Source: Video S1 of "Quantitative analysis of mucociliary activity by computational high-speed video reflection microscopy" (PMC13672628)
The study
The authors grow human nasal epithelial cells, from healthy volunteers and people with primary ciliary dyskinesia, at the air-liquid interface. They film the air-exposed mucus surface in reflected light with a high-speed camera and measure the activity with their Cilialyzer software.

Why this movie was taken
It is the example used to explain the analysis pipeline. There is one greyscale panel, without stain or fluorescent marker. Brightness reports local surface slope: flat spots look brighter, inclined spots darker. Individual cilia are not resolved. Donor status is not stated for this clip. Such recordings were generally made at 300 frames per second for 3 s, in areas with little mucus; this file's playback speed is not given. Scale bar 100 µm.

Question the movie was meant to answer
How does the mucus surface above the cilia change over space and time, and what can be measured from it?

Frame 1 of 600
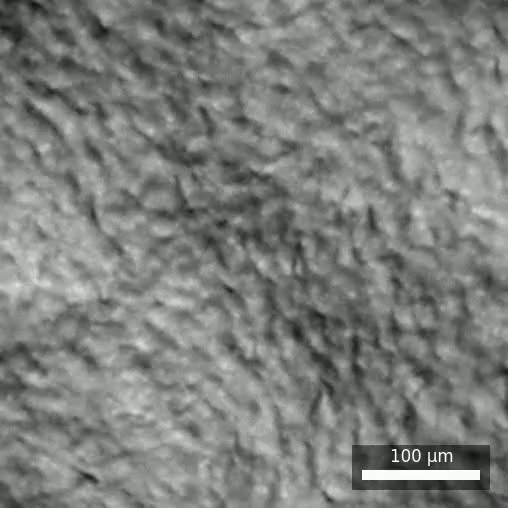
Human nasal epithelial cells, grown with their upper face in air, have built the airway's clearing surface. In such cultures multiciliated cells each carry a couple of hundred motile cilia, secretory cells supply mucins, and basal cells renew the sheet. Dynein motors bend the cilia, typically several to over ten times per second, through a watery periciliary layer. Neighbouring cilia, coupled through that fluid, beat slightly out of phase, producing metachronal waves that push mucus along. In primary ciliary dyskinesia this motor or its coordination fails. The movie probes the beat indirectly: the cilia deform the mucus-air interface above them, so the rhythm, extent and direction of its tilting can be measured.

Here the mucus surface is finely corrugated across the whole field, about 430 µm and so probably dozens of cells wide. Steep, poorly reflecting flanks alternate with flatter patches roughly 10–20 µm across, the span of one to a few cells. The steep bands are elongated, running obliquely in much of the sheet but turning more upright in places, which suggests locally ordered wavefronts whose direction varies between regions. The broader shading probably reflects gentle large-scale curvature of the surface. One frame cannot separate travelling waves from fixed mucus relief; only the change over time will show whether cilia are driving it.

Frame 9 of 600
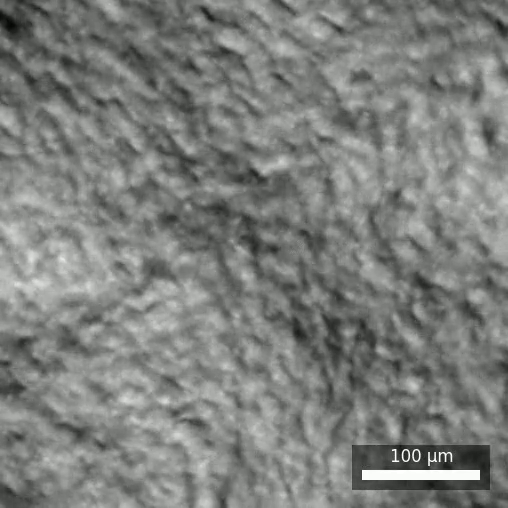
Beating cilia are probably reshaping the mucus-air interface from below: the fine relief changes within eight frames, while the broad light and dark zones stay put. This supports the earlier reading of broad shading as large-scale curvature, and shows that much of the fine texture is not fixed mucus relief. If each frame is one original exposure at 300 per second, about 27 ms has passed, only part of a beat at typical airway frequencies.

The surface changes largely in place. In the upper right, a steep arc forms and persists, while a nearby upright flank weakens and breaks up. A bright ridge beside them stays where it was and brightens. Mucus drifting as one sheet would shift all of these together, so local lifting and tilting by cilia fits better. Longer, more aligned oblique bands now cross the upper sheet, perhaps a passing metachronal phase, but neither wave direction nor a repeating rhythm can be read yet.

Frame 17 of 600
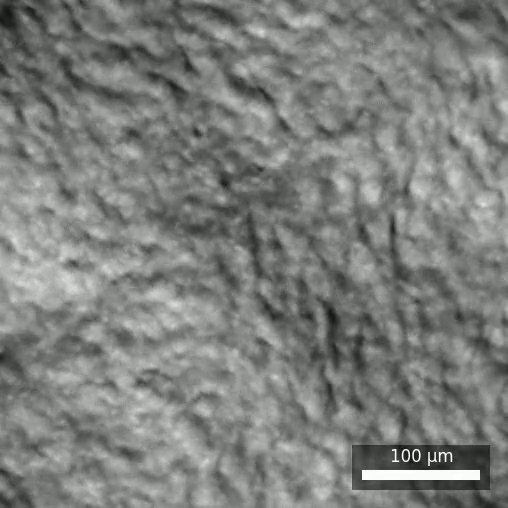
Cilia beneath the centre and right of the sheet are probably entering a shared phase of their beat, because scattered steep patches there have joined into long, nearly upright flanks. These run about 40–80 µm, several cell widths, with neighbours roughly 25 µm apart. Relief this long and regular suggests coordination between cells, as expected for metachronal wavefronts, though the mucus layer could also link the deformations mechanically. The upper left keeps its oblique bands, which supports wave direction differing between local domains.

The central upright flank sharpens and lengthens almost where it began, so no clear travel can be read from it. Beside the bright ridge, a steep line extends toward the upper right, then breaks up by the end, while the ridge dims without moving. The ridge's earlier brightening was therefore transient, as periodic tilting would produce, but no full cycle is visible yet. The broad shading remains, so the large-scale curvature still outlasts this fast activity.

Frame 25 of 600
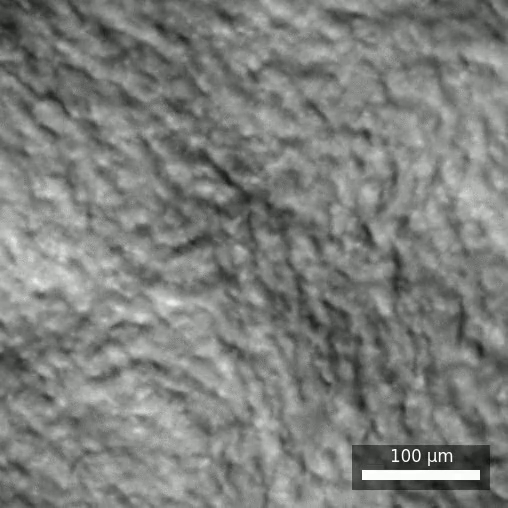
Cilia beneath the centre of the sheet are probably passing out of the phase that raised the long upright flanks. The most central flank shortens and fades, and the strong one toward the scale bar breaks up, while a fresh upright flank steepens farther right. These fronts lasted only a few frames, which fits the reading of a passing beat phase rather than fixed mucus relief.

Where the oblique and upright regions meet, a small steep spot grows into an oblique line about 60 µm long. Just below it, a shorter band tilted the opposite way steepens quickly and then starts to soften. Differently oriented fronts thus converge here, probably because neighbouring ciliary domains beat in different directions or phases and their deformations superpose in the mucus; a crease in the mucus layer could look similar. To the lower left, arched fronts also steepen and then weaken, largely in place. Neither one consistent wave direction nor a completed cycle can be read yet.

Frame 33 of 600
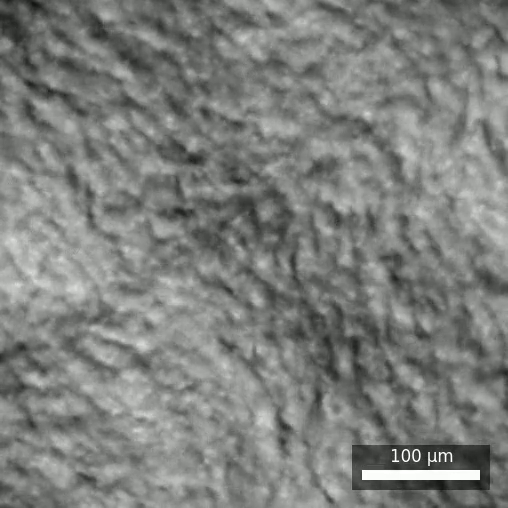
Ciliary beating beneath the meeting point of the two domains is probably entering another phase, because the sharp oblique front there disappears within about three frames. It leaves a diffuse sloping patch, and the oppositely tilted band below it blurs as well. So brief a fold fits deformations that overlap for a moment as neighbouring cells beat, although the bright ridge beside it stays, so some lasting relief underlies this meeting point.

Elsewhere, fronts rise and fall on their own schedules. On the left, a faint steep spot grows steadily into a nearly upright flank about 55 µm long, staying in place. In the lower left, arched fronts give way to oblique ones beside a newly flattened strip. The domains are therefore probably not beating in phase.

At 300 frames per second about 107 ms has passed, and the first beat is closing. Right of centre, a short upright flank and the fold beside it stand again almost where they were at frame 1, and across the sheet the moving relief correlates with frame 1 at about 0.5. That is a partial return at about 9 Hz. Over this first beat, fronts on average also shift about 8 µm in 30 ms toward the upper right, across the oblique bands, so a travelling component accompanies the in-place tilting.

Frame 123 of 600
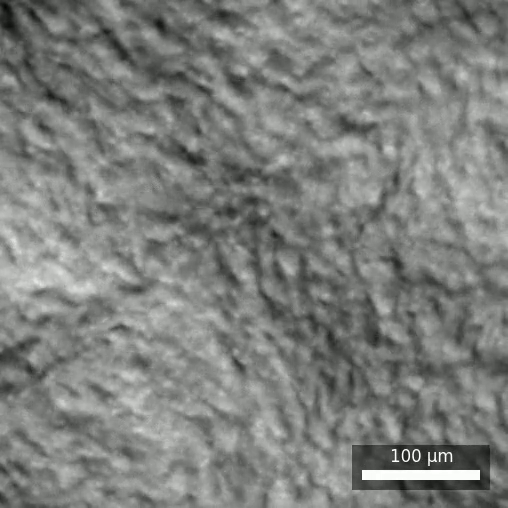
Cilia beneath the centre and right of the sheet are beating rhythmically, as another sequence of relief ends close to where it began. Around frame 99, short steep pieces right of centre join into a front roughly 130 µm long. By frame 111 it has broken up, as an arched front steepens nearer the centre. At frame 123, several steep spots and an oblique flank reappear almost where they were at frame 91; the sheet as a whole matches best after 33–34 frames. At 300 frames per second that is about 110 ms, or 9 Hz, within the usual airway range and the same as in the first beat. The match is only partial (correlation about 0.5), so the shape of the relief varies from beat to beat or between cells.

Since frame 33, the domains and broad shading have persisted, which suggests sustained beating without wholesale mucus displacement. A few steep spots recur beside the centre in the upper-left domain; fixed mucus relief may contribute there. Much of the long front rises and falls in place, yet averaged over the sheet, fronts again shift about 13 µm in 30–40 ms toward the upper right. The waves are therefore probably part standing, part travelling.

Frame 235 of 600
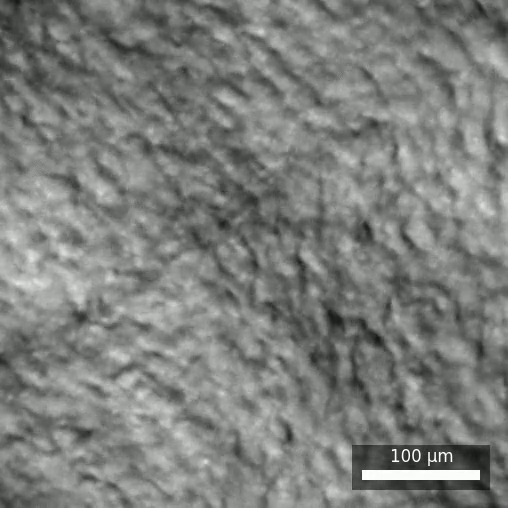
Cilia beneath the centre and right of the sheet keep beating rhythmically, since another sequence of relief closes on itself. A compact steep spot right of centre, clear at frame 203, is gone by frame 211 and returns to nearly the same place at frame 235, along with an upright flank and a steep fold closer to the scale bar. The match is best at 33–34 frames, again about 110 ms or 9 Hz at 300 frames per second, which strengthens the earlier estimate.

Within the cycle, an upright central flank lengthens to about 60 µm by frame 219, then breaks up. An oblique front above it extends into an arc by frame 223 and fades by frame 235. Neighbouring cells thus probably peak at different phases. The return remains partial, so frequency or coupling may vary locally. The domains and broad shading have lasted over several beats, suggesting stable ciliary alignment. The sheet-wide shift of fronts also keeps its direction, toward the upper right at about 0.3 mm/s, although single flanks still seem to rise and fall in place.

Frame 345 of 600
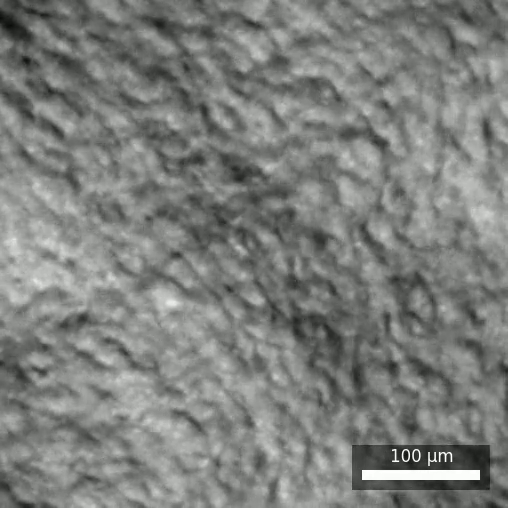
Ciliary beating continues at much the same pace, as another sequence of relief closes after 32–34 frames, again about 9 Hz at 300 frames per second. Right of centre, a flat patch rimmed by a steep oval is clear at frame 313. It gives way to upright flanks, is gone by frame 329, and has re-formed near the same place by frame 345. Its return suggests that a group of cells lifts or dents the mucus there on each beat; a bubble or fixed lump would have stayed. A steep arc above it and a compact patch near the centre also recur, though imperfectly.

Within this cycle, an oblique flank near the centre fades in place, so by eye the tilting still looks local. Averaged over the sheet, however, the fronts advance about 10 µm in 30 ms, upward and slightly to the right. A travelling wave thus runs through the sheet at about 0.3 mm/s, in nearly the direction of the earlier beats.

The domains and broad shading persist after roughly three more beats, again suggesting stable ciliary alignment and little net mucus displacement.

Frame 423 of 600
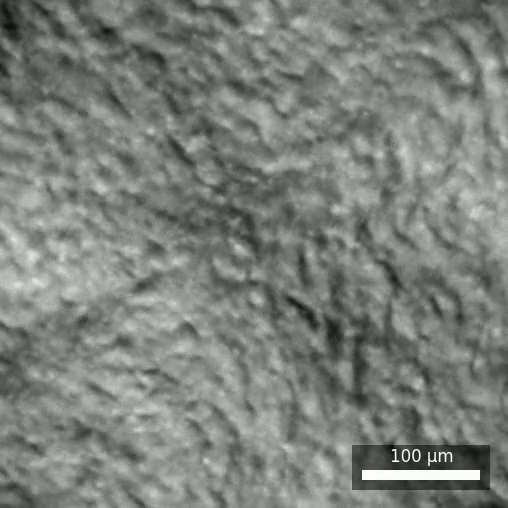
Ciliary beating is still sustained at much the same pace, and another sequence, frames 391 to 423, gives one of the clearer returns so far. A steep patch toward the scale bar, an upright flank beside it, another in the centre and an oblique flank farther right all reappear close to where they began. At 300 frames per second this again means about 9 Hz, and several cell groups returning together suggests similar local frequencies.

Between these matching states, the upright flanks give way to a branched fold by frame 399. A wider flat patch opens at frames 403–407 and is gone by 411, before an oblique flank sharpens by 419. The small oval seen earlier does not clearly return around frames 409–411, when two more beats would bring it back. The relief there keeps only weak resemblance after two beats (correlation below 0.2, against about 0.55 after one), so the rhythm is steadier than the exact shape, perhaps because frequency or coupling varies between cells.

Steep spots mostly grow and fade in place, but the average shift toward the upper right continues, about 11 µm in 30 ms. The lasting domains and broad shading again suggest stable alignment and little bulk mucus displacement.

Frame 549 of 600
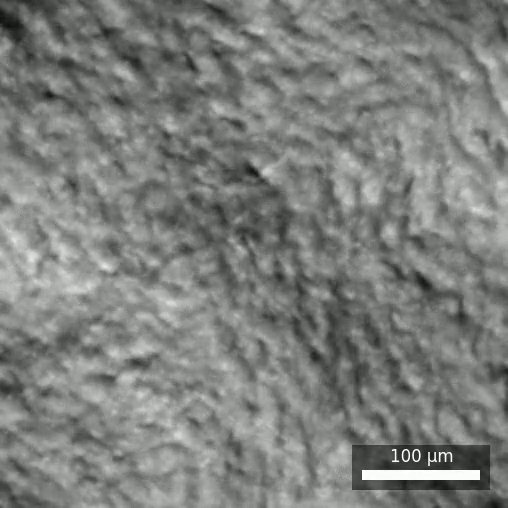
Ciliary beating goes on without visible slowing, as another sequence of relief closes over frames 517 to 549, again about 9 Hz at 300 frames per second. Right of centre, a narrow upright fold, an oblique flank, an upright flank beyond it and a steep spot toward the scale bar all reappear close to where they began, though the oblique flank is now stronger.

In between, a bracket-shaped fold forms by frame 521 and soon fades. By frame 529, separate steep spots line up as an oblique front roughly 130 µm long, which holds until about frame 533 and breaks up by frame 537. Its upper spots stay in place, so many cells probably peak almost together along this front. Across the sheet, fronts nevertheless advance about 10 µm in 30 ms toward the upper right, as in earlier beats.

Compared with frame 423, the broad shading and domains persist but individual flanks do not match. Part of this is phase, since 126 frames is only about 3.8 beats. Part is real change: matched phases resemble each other well after one beat, weakly after two and hardly at all after four, so the common rhythm outlasts any particular pattern of relief, probably because neighbouring cell groups slip in phase.

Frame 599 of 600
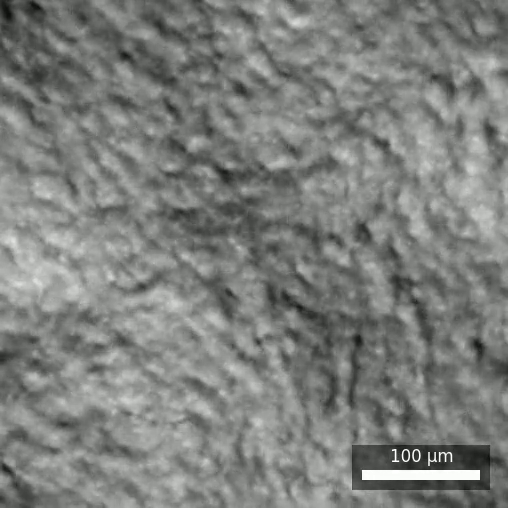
Cilia are still beating at the end of the clip, and frames 567 to 599 give one of the clearer returns: a compact steep spot right of centre, the oblique chain below it and a spot toward the scale bar all re-form in place. That again means about 9 Hz at 300 frames per second. A second phase also repeats: the strong oblique flank of frame 549 is back by frame 583, beside a similar fold, so the period does not depend on one chosen state.

Between these states, the compact spot is gone by frame 571, and the oblique flank peaks around frames 583–587, then breaks up. An oppositely tilted band at the domain meeting point strengthens by frame 595 and softens by 599, so neighbouring cell groups probably peak at different phases. A pair of upright flanks toward the scale bar ends sharper than one beat earlier.

Persistent domains and shading still suggest stable alignment. The fronts keep their mean advance toward the upper right, about 0.3 mm/s, to the end, while the lasting relief beneath them has not moved measurably, so waves cross the surface without dragging it along as a sheet.

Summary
Multiciliated nasal cells, powered by dynein, beat beneath the mucus and rhythmically tilt its surface throughout the clip, which lasts about 2 s if the frames are original exposures at 300 per second. Flanks 40–80 µm long rise and break up within each beat, and the relief partly returns after 33–34 frames, from the first beat (frames 1–34) to the last (567–599).

The area-averaged rhythm is 9.0 Hz and does not slow. Patches differ, mostly between 8 and 10 Hz: one spot in the upper-right domain darkens 21 times, every 29 frames or about 10 Hz. The moving relief resembles itself well after one beat (correlation 0.55), less after two (0.23) and not after four, so local patterns are soon lost while the common rhythm persists.

Fronts tilt partly in place and partly travel. Averaged over the sheet, they advance about 10 µm in 30 ms toward the upper right, roughly perpendicular to the oblique bands, in every stretch of the clip. Fixed relief lies beneath them and does not drift. Cell groups keep their domain-specific orientations, probably because their ciliary alignment is stable.

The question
The movie answers much of this. Frequency: about 9 Hz overall, mostly 8–10 Hz locally, if playback preserves 300 frames per second. Spatial organisation: domains of oblique and upright fronts (frames 25, 423, 599), with a broad range of spacings, about 20–40 µm and strongest near 25 µm.

Wave travel: a mean direction toward the upper right, shared by 21 of 23 overlapping regions, at about 0.2–0.3 mm/s; some fronts near the top edge run faster, about 0.5 mm/s. In excised mammalian tracheae imaged the same way, waves move at about 0.1–0.4 mm/s with spacings of 43–58 µm, nearly along the direction of mucus transport (PMC8827335). By analogy this culture would probably push mucus toward the upper right, but no tracer shows it. Individual ciliary strokes, mucus transport and donor status cannot be read.

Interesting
1. Neighbouring cells keep different tempos. On one line, the outer 25 µm near the top edge cycles at about 8 Hz with fronts travelling outward, while a segment just beyond tilts nearly in place at about 10 Hz. Without one shared frequency they cannot hold a fixed phase, which may explain why patterns last only a few beats. I am confident of the difference, less so of its cause. Test: map frequency and phase in two dimensions, then stain cilia and basal-body polarity in the same field.

2. The travelling streaks become irregular around frames 260–380, then recover, while the neighbouring rhythm continues. Phase slip between the two tempos could do this without cells stopping, or waves from two domains may interfere. Moderately sure. Test: track phase defects in longer recordings while changing mucus viscosity.

3. Fine relief that never moves underlies the waves across the whole field, roughly two-fifths of the fine contrast, including the ridge at the domain meeting point and a bright band on the sampled line. It shifts by less than about 0.1 µm in 2 s. It could be anchored mucus, the shape of the epithelium below or a fixed optical pattern. I am sure it persists, unsure what it is. Test: move the stage, add tracer beads, wash off mucus and stain for cilia and mucins.

